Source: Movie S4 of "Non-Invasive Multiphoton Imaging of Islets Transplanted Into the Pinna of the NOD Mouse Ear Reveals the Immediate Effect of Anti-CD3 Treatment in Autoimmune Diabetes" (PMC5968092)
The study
The authors graft pancreatic islets into a small pocket in the ear flap (pinna) of mice, image the graft through the skin of the living, anaesthetised animal by multiphoton microscopy, and use this to study immune cells and an antibody treatment in autoimmune diabetes.

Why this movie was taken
It is part of testing what the ear graft can be used to monitor. Islets from NOD-scid mice were grafted into a NOD Foxp3-GFP recipient, in which cells expressing Foxp3 (regulatory T cells) also express GFP. No antibody treatment is mentioned for this movie. Green: Foxp3+ T cells (GFP); red: blood vessels (injected quantum dots); blue: collagen (second harmonic signal). The islet cells carry no label of their own. Single panel, 21 frames, about 40 s apart by the printed clock, from 0 to about 13.4 min. Scale bar 100 µm. The day after grafting is not stated for this movie, nor whether frames are projections or single planes.

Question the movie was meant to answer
Can Foxp3+ cells be imaged in the grafted ear without surgery, and if so, where are they and how do they behave over time?

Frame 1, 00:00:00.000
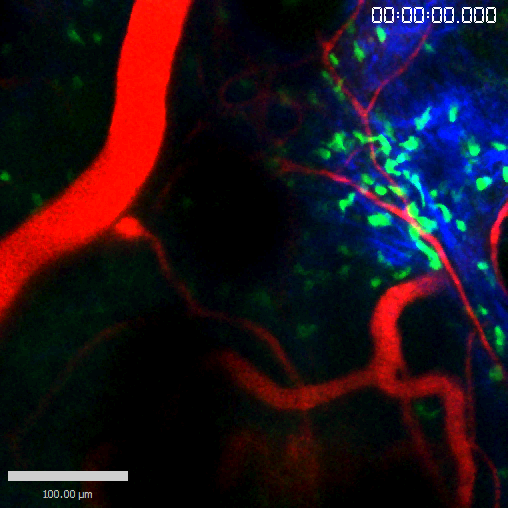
The recipient's regulatory T cells have gathered densely in one part of the grafted ear. Foxp3 is the transcription factor that maintains their suppressive programme, and in NOD mice these cells restrain, incompletely, the effector T cells that attack beta cells. NOD-scid donors lack mature T cells, so the GFP+ cells must come from the host, probably having left the blood through inflamed venules. Once in tissue, T cells generally crawl along matrix and vessels, pausing where they meet antigen-presenting cells. The movie asks whether these cells can be followed through intact skin, and whether they patrol or stay put.

At this moment, dozens of Foxp3+ cells crowd a collagen-rich area threaded by thin, capillary-sized vessels, many lined up beside the branches; only sparse, mostly dimmer cells lie elsewhere, including near the vessel roughly 45 µm wide. Some are rounded and others elongated, a mix that suggests motility but cannot prove it in a still. The vessels are filled with tracer and sharply bounded, so they are perfused without obvious gross leakage. Where cells overlap a vessel, they could be inside, against or above it. The islets are unlabelled, so the dark areas could be graft, hair follicle or simply poorly sampled tissue, and the cluster cannot yet be placed inside an islet.

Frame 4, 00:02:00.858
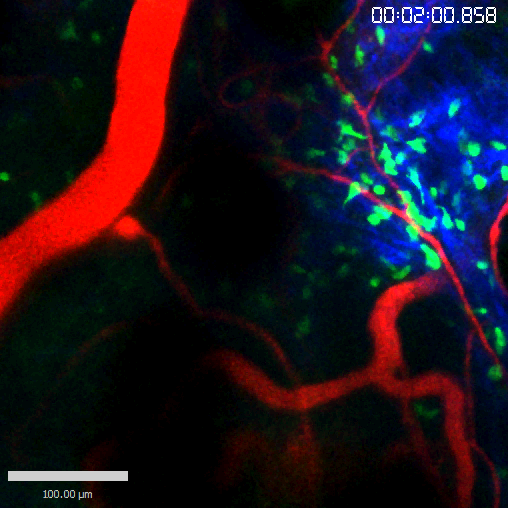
The Foxp3+ cells are alive and motile, but most probe locally rather than travel: about two thirds of those that can be followed lie within 3 µm of where they began. One, flanking the capillary above the fork, slides about 11 µm along it toward the fork. Another, just outside the lower branch, moves about as far, stretching until its broad end touches the vessel while a thin tail trails behind. A third draws back from the stem capillary just below the fork, leaving a narrow process toward it. The first two displacements imply roughly 5-6 µm/min, and as the vessels shift by less than half a micrometre, tissue movement does not explain them. The broad front and thin rear fit amoeboid crawling, in which actin pushes forward and myosin contracts the rear.

Many neighbours, including a round cell between the branches, hold position, and those where the branches converge mainly change shape. Contact with unlabelled antigen-presenting cells or adhesion to perivascular matrix could hold them there. Motion at these speeds excludes free carriage in blood, though not crawling along the inner vessel wall.

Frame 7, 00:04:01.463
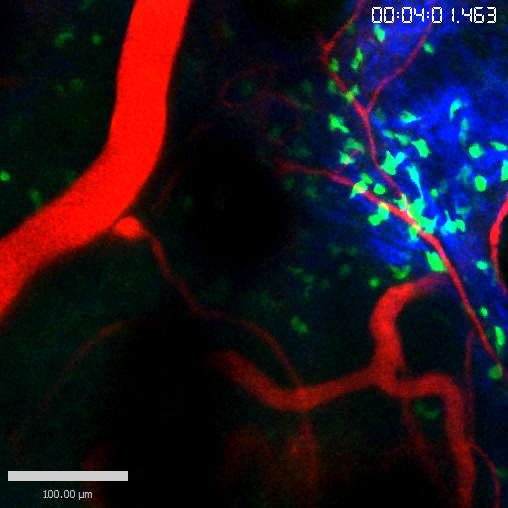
Regulatory T cells keep remodelling around the capillaries without dispersing, which favours local surveillance over passage through the area. The cell that had drawn back from the stem capillary backs away a further 10 µm or so over two minutes, draws in much of its narrow process and becomes more compact, as expected when rear adhesions release and myosin contracts the tail. The cell on the lower branch does the reverse, its broad end now overlapping the vessel while its tail shortens. A second cell, one of a touching pair just outside that branch, pushes its leading edge onto the vessel from the same side while its round partner stays behind. Contact with vessels therefore seems to form and break cell by cell. Although these two neighbours head the same way, the group shows no shared direction that would suggest one strong chemokine gradient, and overlap does not prove adhesion or crossing of the wall.

In the collagen, one cell stretches and moves about 7 µm toward the stem capillary, while another closes on its neighbour. Several round cells remain fixed beside these movers, so arrest is probably a matter of individual cell state or contacts, not tissue-wide confinement.

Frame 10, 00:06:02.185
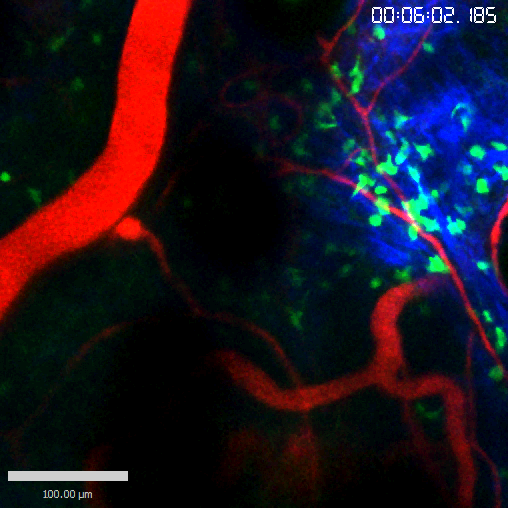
The Foxp3+ population keeps its place while individual cells exchange contacts and begin to pass the capillary. The cell that came up to the lower branch from outside now has most of its body between the branches and only a thin tail trailing back across the vessel. The second cell following it slides about 7 µm away from its round partner and lies astride the same branch, while the partner stays put. Neither is swept along by flow, so both are probably crawling over, under or around the capillary; in this projection or plane the depth cannot be told.

The cell that had been backing off the stem capillary moves away by a further 8-10 µm. It loses its compact body for a dimmer, spread form with a thin curved edge, so it has probably flattened or slipped partly out of the imaged depth. Above the fork, a cell that overlapped the vessel leaves it and meets its elongated neighbour.

In the collagen, the cell that was closing on its neighbour reaches it, while that neighbour bends into a thin arch about 18 µm across, as if around a fibre bundle or an unlabelled cell. Even an isolated cell outside the cluster extends processes and shifts, so motility does not depend on crowding. Several round cells still barely move.

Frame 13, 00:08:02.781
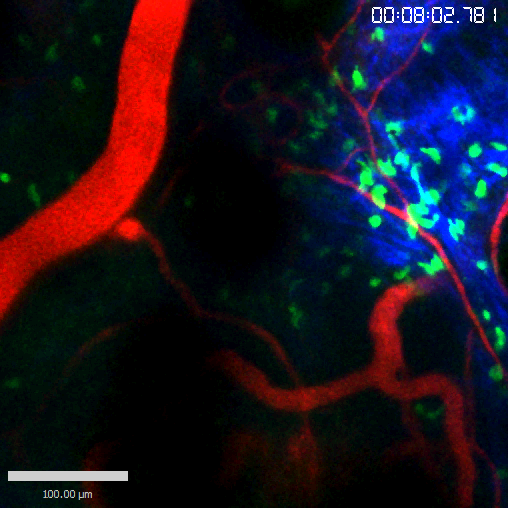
Two regulatory T cells are passing the lower branch from its outer side into the wedge between the branches, so a fine capillary is no barrier to their crawling. The first draws in the spiky tail it had across the vessel and now lies on the inner side. The second advances about 9 µm until its leading end presses against the round cell between the branches. That round cell keeps its place, so it is the mover that makes this contact, and the two outlines become hard to separate. The second cell's former partner also stays fixed just outside the branch, so moving and arrested cells lie side by side and pausing varies cell by cell.

In the collagen, the arched cell and the one that reached its open side together form a near-complete ring about 18 µm across. Two cells curled against each other therefore explain the ring better than one cell closing on itself. The core could be another cell, perhaps antigen-presenting, a bit of matrix, or simply the gap between them. The collagen cell that has been heading toward the stem capillary moves about 10 µm and curls around a small dark gap of its own.

Above the fork, the paired cells shorten into one compact body, so their contact can no longer be resolved. The cluster itself does not disperse.

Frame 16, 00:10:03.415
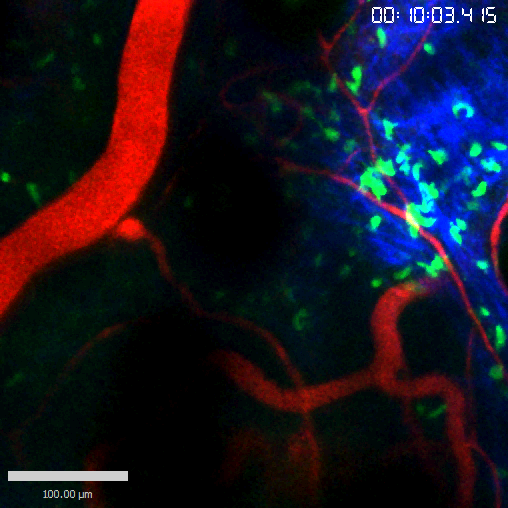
Regulatory T cells now gather into a tight group beside the lower branch while loosening other contacts, so the cluster persists through turnover of partners. The second cell to pass this branch draws most of its body off the inner side of the vessel by about 7 µm, leaving a thin spike toward it. It began outside the branch and now lies between the branches, having travelled roughly 20 µm in about eight minutes. Its outline merges with the first crossing cell, the stationary round cell and a cell on the stem capillary. An unlabelled antigen-presenting cell might draw them together, but crowding in the narrow wedge would look similar.

In the collagen, the ring opens on one side into a crescent. One of its two probable members has released its end or left the imaged depth, so the encirclement looks transient. The curled cell nearer the fork straightens and loses its gap.

The compact body above the fork lengthens into two lobes, perhaps the pair beginning to separate. The round cell outside the lower branch elongates without travelling, so its arrest is not inertness. Sparse cells far from the cluster also keep reshaping.

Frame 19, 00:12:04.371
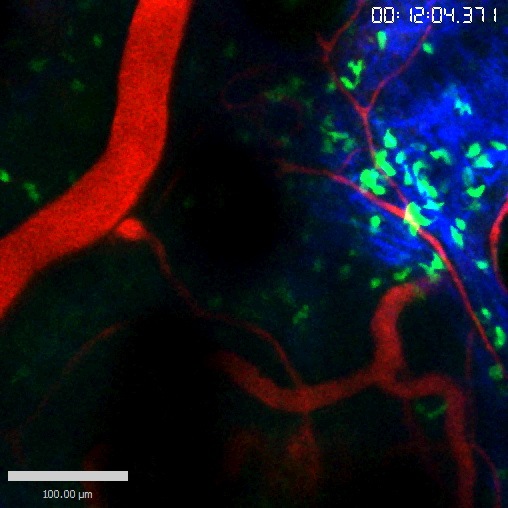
Contacts among the regulatory T cells loosen within minutes while the cluster stays put, so continual local probing describes most of them better than lasting attachment. Above the fork, the two-lobed body pulls apart into a V-shaped cell and a branched one, joined at most by a thin bridge, which supports the earlier reading of a pair separating.

In the collagen, the crescent thins and then collapses into a small, irregular body, so the encirclement was brief; release from the core or movement partly out of the imaged depth could explain this.

The group beside the lower branch loosens. The two cells that crossed the branch draw together into one broad mass, and the round cell shows again beside it, unmoved through the whole encounter. The dark bay between them is probably just the space they leave, as faint GFP lies in it. A cell along the stem capillary lengthens on that vessel as it parts from the group.

The cell that has been crossing the collagen slides another 10 µm and rounds into a broad wedge close to the stem capillary. It has come about 30 µm in 12 min, so a minority do travel in a sustained direction. At the convergence one cell still overlaps the vessel almost unmoved, so stable perivascular arrest coexists with this turnover.

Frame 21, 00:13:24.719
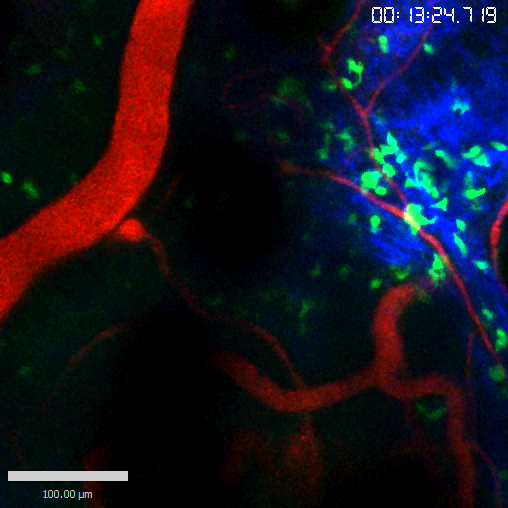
The regulatory T cells end the sequence still rearranging contacts within a cluster that has held its place for over 13 minutes. The wedge-shaped cell completes its passage through the collagen: within 40 s it extends to the stem capillary and touches the elongated body there, about 35 µm from where it started. That body then resolves into an upper part overlapping the capillary and a rounder lower part, probably two cells rather than one stretching. Beside the lower branch, the round cell becomes nearly separate from the mass of crossing cells, still where it began.

Above the fork, a thin curved arm still links the pair, so their separation is incomplete. At the convergence, the perivascular cell holds fast while a neighbour shifts about 7 µm away and becomes triangular. The tracer in several vessels has dimmed by nearly half while GFP and collagen have not, which fits clearance or bleaching rather than lost perfusion, and no obvious leak appears.

Foxp3+ cells can therefore be followed in the grafted ear, concentrated in vascularised collagen. Many probe locally or stay arrested, while others cover 20 µm or more. Antigen recognition, suppression and position relative to islets remain unshown.

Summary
Foxp3+ regulatory T cells, which restrain autoimmune effector T cells, are concentrated in a collagen-rich area threaded by fine vessels. At 0 min dozens crowd there, many beside the branching capillaries, with sparse, mostly dimmer cells elsewhere. By 2 min a few have crawled about 11 µm, roughly 5-6 µm/min, with the broad front and thin tail of amoeboid movement, while most move less than 3 µm. Between 2 and 10 min two cells pass the lower branch from its outer side into the wedge between the capillaries, where they press against a round cell that never moves. In the collagen one cell arches, a second reaches its open side by 6 min, and together they make a near-complete ring at 8 min that opens by 10 and collapses by 12 min. Another cell travels about 35 µm through the collagen to the stem capillary by 13.4 min. A pair above the fork meets at 6 min and partly separates by 12 min. The cluster remains throughout while its contacts turn over, probably through local surveillance, though no antigen-presenting cell or suppression is visible.

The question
The movie answers this partly. GFP+ cells are resolved individually for 13.4 min, except where they crowd together; that this needed no surgery at imaging rests on the stated method. The 0 min frame shows where they are: clustered in vascularised collagen, many against or overlapping capillaries. Behaviour is mixed. Of 35 cells or spots followed for at least 10 min, about a third end within 3 µm of their start and about a quarter end more than 20 µm away, with no strong shared direction; links within the crowd are approximate. About half average 2 µm/min or more. In mouse flank skin only 8.5% of regulatory T cells reached that speed at rest but over half did a day after inflammatory challenge (PMC8143438), so this graft site behaves more like inflamed skin, allowing for different sampling. Position relative to the islets is unresolved because islet cells are unlabelled. In another graft of this study, with all T cells labelled, T cells pack into a compact rounded mass; no such mass appears here. Overlap cannot separate cells inside vessels from those outside, and without depth, true speeds remain uncertain.

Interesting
First, the cluster favours fine vessels over the widest one, and holds its place while its members move. This could mark a perivascular niche with chemokines or antigen-presenting cells, or an entry site. In skin, T cells also gather with antigen-presenting cells around hair follicles (PMC4866325). I am confident of the pattern in this field, less so of its cause, since imaging depth may vary. CD11c reporters, islet labels and depth stacks in several grafts would test it.

Second, two neighbours cross the same capillary in the same direction within minutes of each other. They could be following a local cue, such as the stationary cell or an unlabelled partner in the wedge, or a shared path along matrix. I am sure they change sides and unsure why, or whether they pass over or under. Depth stacks and chemokine receptor blockade would help.

Third, some GFP+ bodies barely move for 13 min right beside movers: a round cell between the branches, two in the collagen and one by the wide curved vessel. They could be adherent, antigen-engaged, unhealthy or, for the least changing, autofluorescent. Arrest is clear and its cause unknown. Longer tracking with calcium or Nur77 reporters and integrin blockade could separate these possibilities.

